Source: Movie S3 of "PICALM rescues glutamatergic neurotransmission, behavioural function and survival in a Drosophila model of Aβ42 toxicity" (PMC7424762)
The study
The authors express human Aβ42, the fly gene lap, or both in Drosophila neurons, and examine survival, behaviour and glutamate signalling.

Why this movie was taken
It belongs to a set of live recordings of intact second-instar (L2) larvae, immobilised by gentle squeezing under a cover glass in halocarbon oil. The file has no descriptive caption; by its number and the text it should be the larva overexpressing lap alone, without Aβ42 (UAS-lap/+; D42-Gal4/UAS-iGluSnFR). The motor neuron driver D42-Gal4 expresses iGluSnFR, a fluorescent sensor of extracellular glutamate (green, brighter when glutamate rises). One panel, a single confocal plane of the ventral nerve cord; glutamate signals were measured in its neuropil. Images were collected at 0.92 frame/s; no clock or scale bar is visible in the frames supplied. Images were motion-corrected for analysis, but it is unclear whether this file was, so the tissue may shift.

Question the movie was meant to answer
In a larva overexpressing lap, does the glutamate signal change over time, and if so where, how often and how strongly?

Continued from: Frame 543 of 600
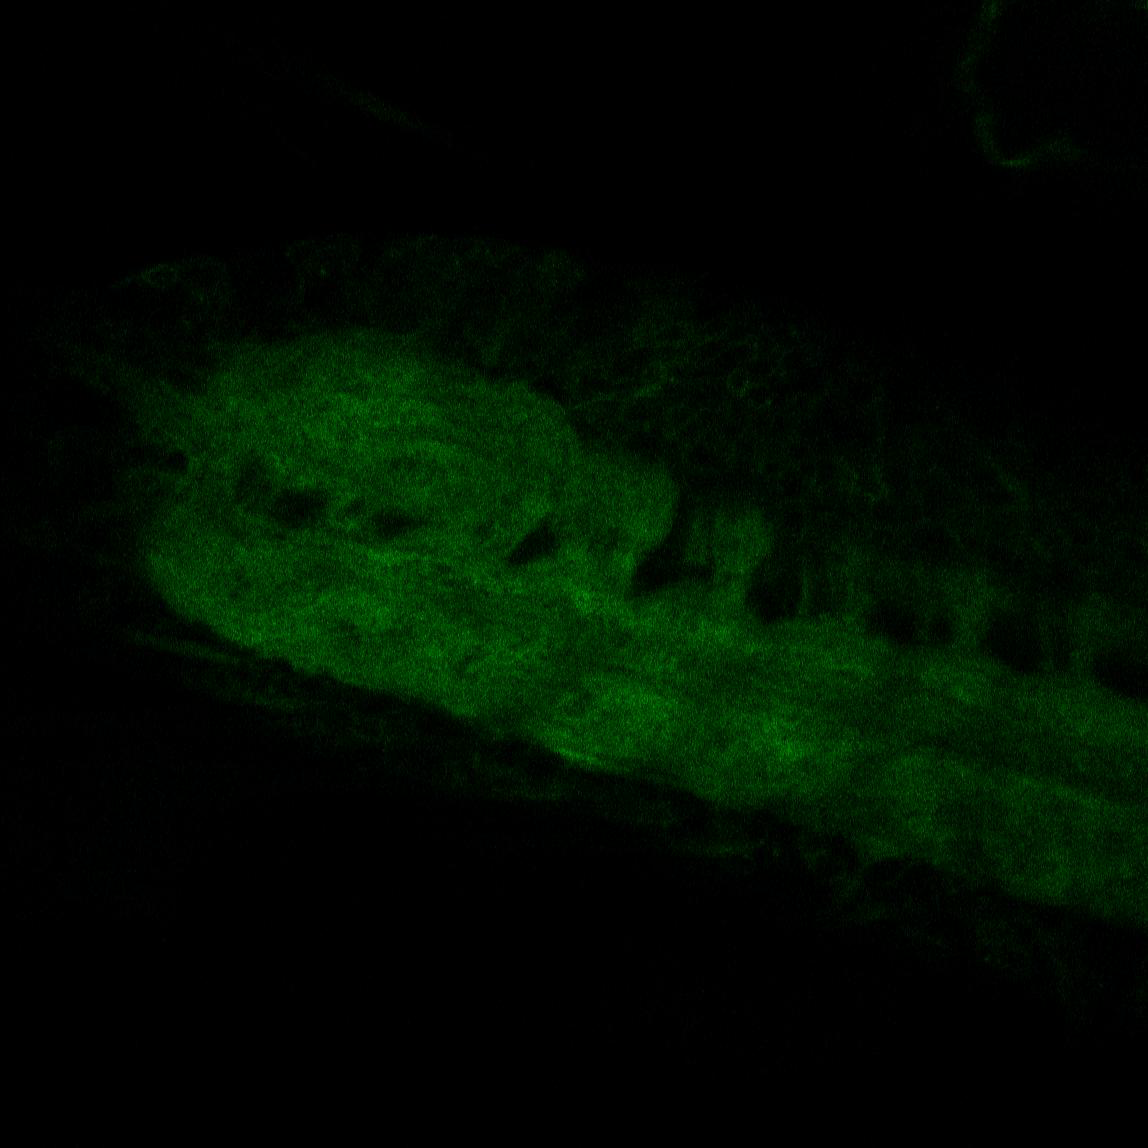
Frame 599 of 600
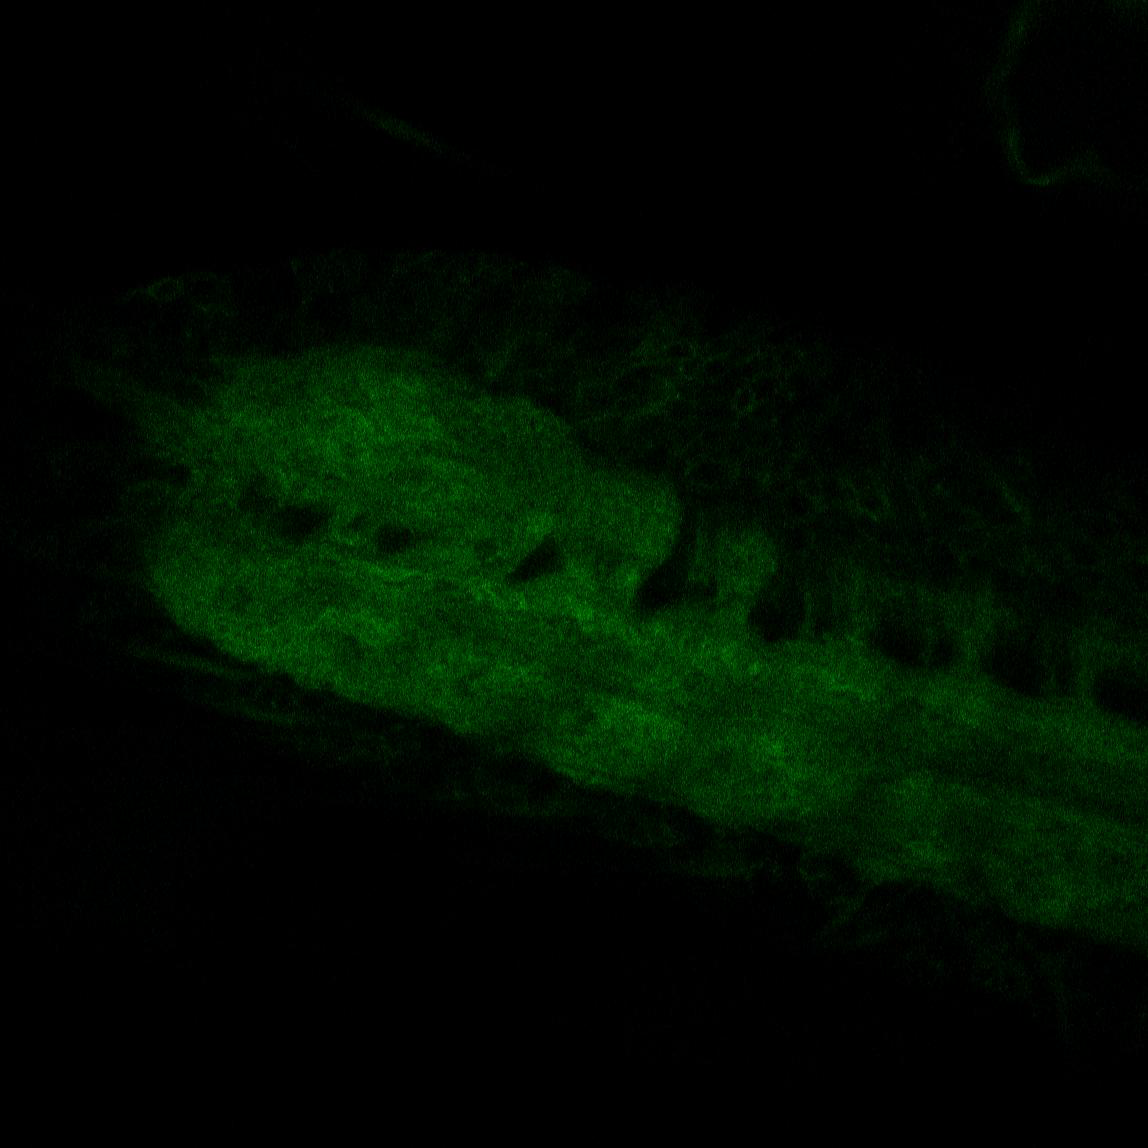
Glutamate surges twice more around the posterior D42 neurites in this last minute. About 17 s in, lateral neuropil near the tip brightens in both halves, by about 25% in one and 9% in the other. About 45 s in it brightens again, by about 30% and 12%, and stays raised for about 9 s, longer than most bouts. Both fade without passing into the middle segments, and by the end the tip is back near its resting level with faint patchiness. The midline fibre strengthens with both bouts while the cortex does not, so release is a better explanation than a general change of focus.

The cord settles from its last displacement early in the interval and then stays almost still, so neither bout depends on movement. The curved fibres that had appeared in one half fade as the cord settles, supporting their reading as neurites crossing the plane. The two lateral patches further forward stay bright throughout, as dense neurites or tonic glutamate would.

Overall, this larva releases glutamate in irregular posterior bouts over a steady baseline, with full forward waves only in the first half of the recording. Whether lap alters their frequency or strength cannot be judged from one animal without a matched control.

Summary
In the larval nerve cord, interneurons release glutamate onto motor neuron dendrites, and in other work astrocyte-like glia clear it (PMC6682402). iGluSnFR on D42 neurons reports this as local brightening for a few seconds over a steady baseline.

Two patterns appear. In four forward waves, at about 55–66, 110–124, 192–205 and 305–317 s, brightening starts in the posterior lateral neuropil and passes from segment to segment in both halves, at roughly 2 s per segment. The first three reach the front of the field; the fourth weakens sooner. In posterior bouts the same tip sites brighten on both sides without a wave. Five came before the last wave (about 84, 139, 163, 186 and 224 s), with weaker candidates near 264 and 291 s. Sixteen clear bouts followed from 336 s to about 634 s, and no full wave was seen in that time.

The cord moved repeatedly, probably pushed by muscle or gut, and slid to a new position near 310–335 s. By the end the midline fibre had largely left the plane and the gaps between anterior segments in one half had widened, so depth had drifted. The field dimmed by about a quarter, which cannot be read as glutamate loss.

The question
Yes, glutamate changes over time, mainly in lateral neuropil near the posterior tip and, in four waves, along the whole visible cord or much of it. About 25 clear events occur in 650 s, roughly 2.3 per minute, mostly 10 to 30 s apart. A bout lifts the tip neuropil by about 20 to 45% in one half and 10 to 20% in the other, for about 5 s. The strongest patches of a wave rise by about 40 to 55%.

Frames 52–62, 102–115, 178–190 and 283–293 show the waves; frames 310, 377, 461 and 584 show bouts, and frames 325, 505 and 599 a dim tip. Frames 244 and 269 are weak, with displacement just after. Companion recordings from the same study range from three or four weak events in 600 frames to frequent waves in both directions. Their files do not state genotype, so lap's effect cannot be judged from one animal each.

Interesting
1. Full waves stop in the second half, while posterior bouts continue and become more frequent. In isolated nerve cords about a quarter of synchronous posterior activations lead to no wave (PMC4637366), so these may be aborted wave starts. The plane drifted at about the same time, but forward lateral neuropil stayed in view. I am fairly sure of the pattern, not of the cause. Volumetric imaging of iGluSnFR with a calcium sensor in motor neurons, in several larvae per genotype, would test it.

2. Cord displacements tend to follow events: 9 of 16 peaked within about 6 s after one, where about 5 would be expected by chance. One motor program may drive both, though movement also occurred without any event. Confidence is low to moderate. Recording muscle contraction with a glutamate-insensitive reference fluorophore, and repeating in isolated nerve cords, would separate them.

3. The midline fibre, first taken as a structural landmark, strengthened in all 20 isolated bouts measured, by about 9%, while cortex did not change and forward neuropil rose only about 2%. A general focus change is therefore unlikely, and its neurites may receive glutamate too. Confidence is moderate. Ratiometric depth stacks, with release blocked in glutamatergic interneurons, would decide; tracing its D42 neurites would identify the cells.

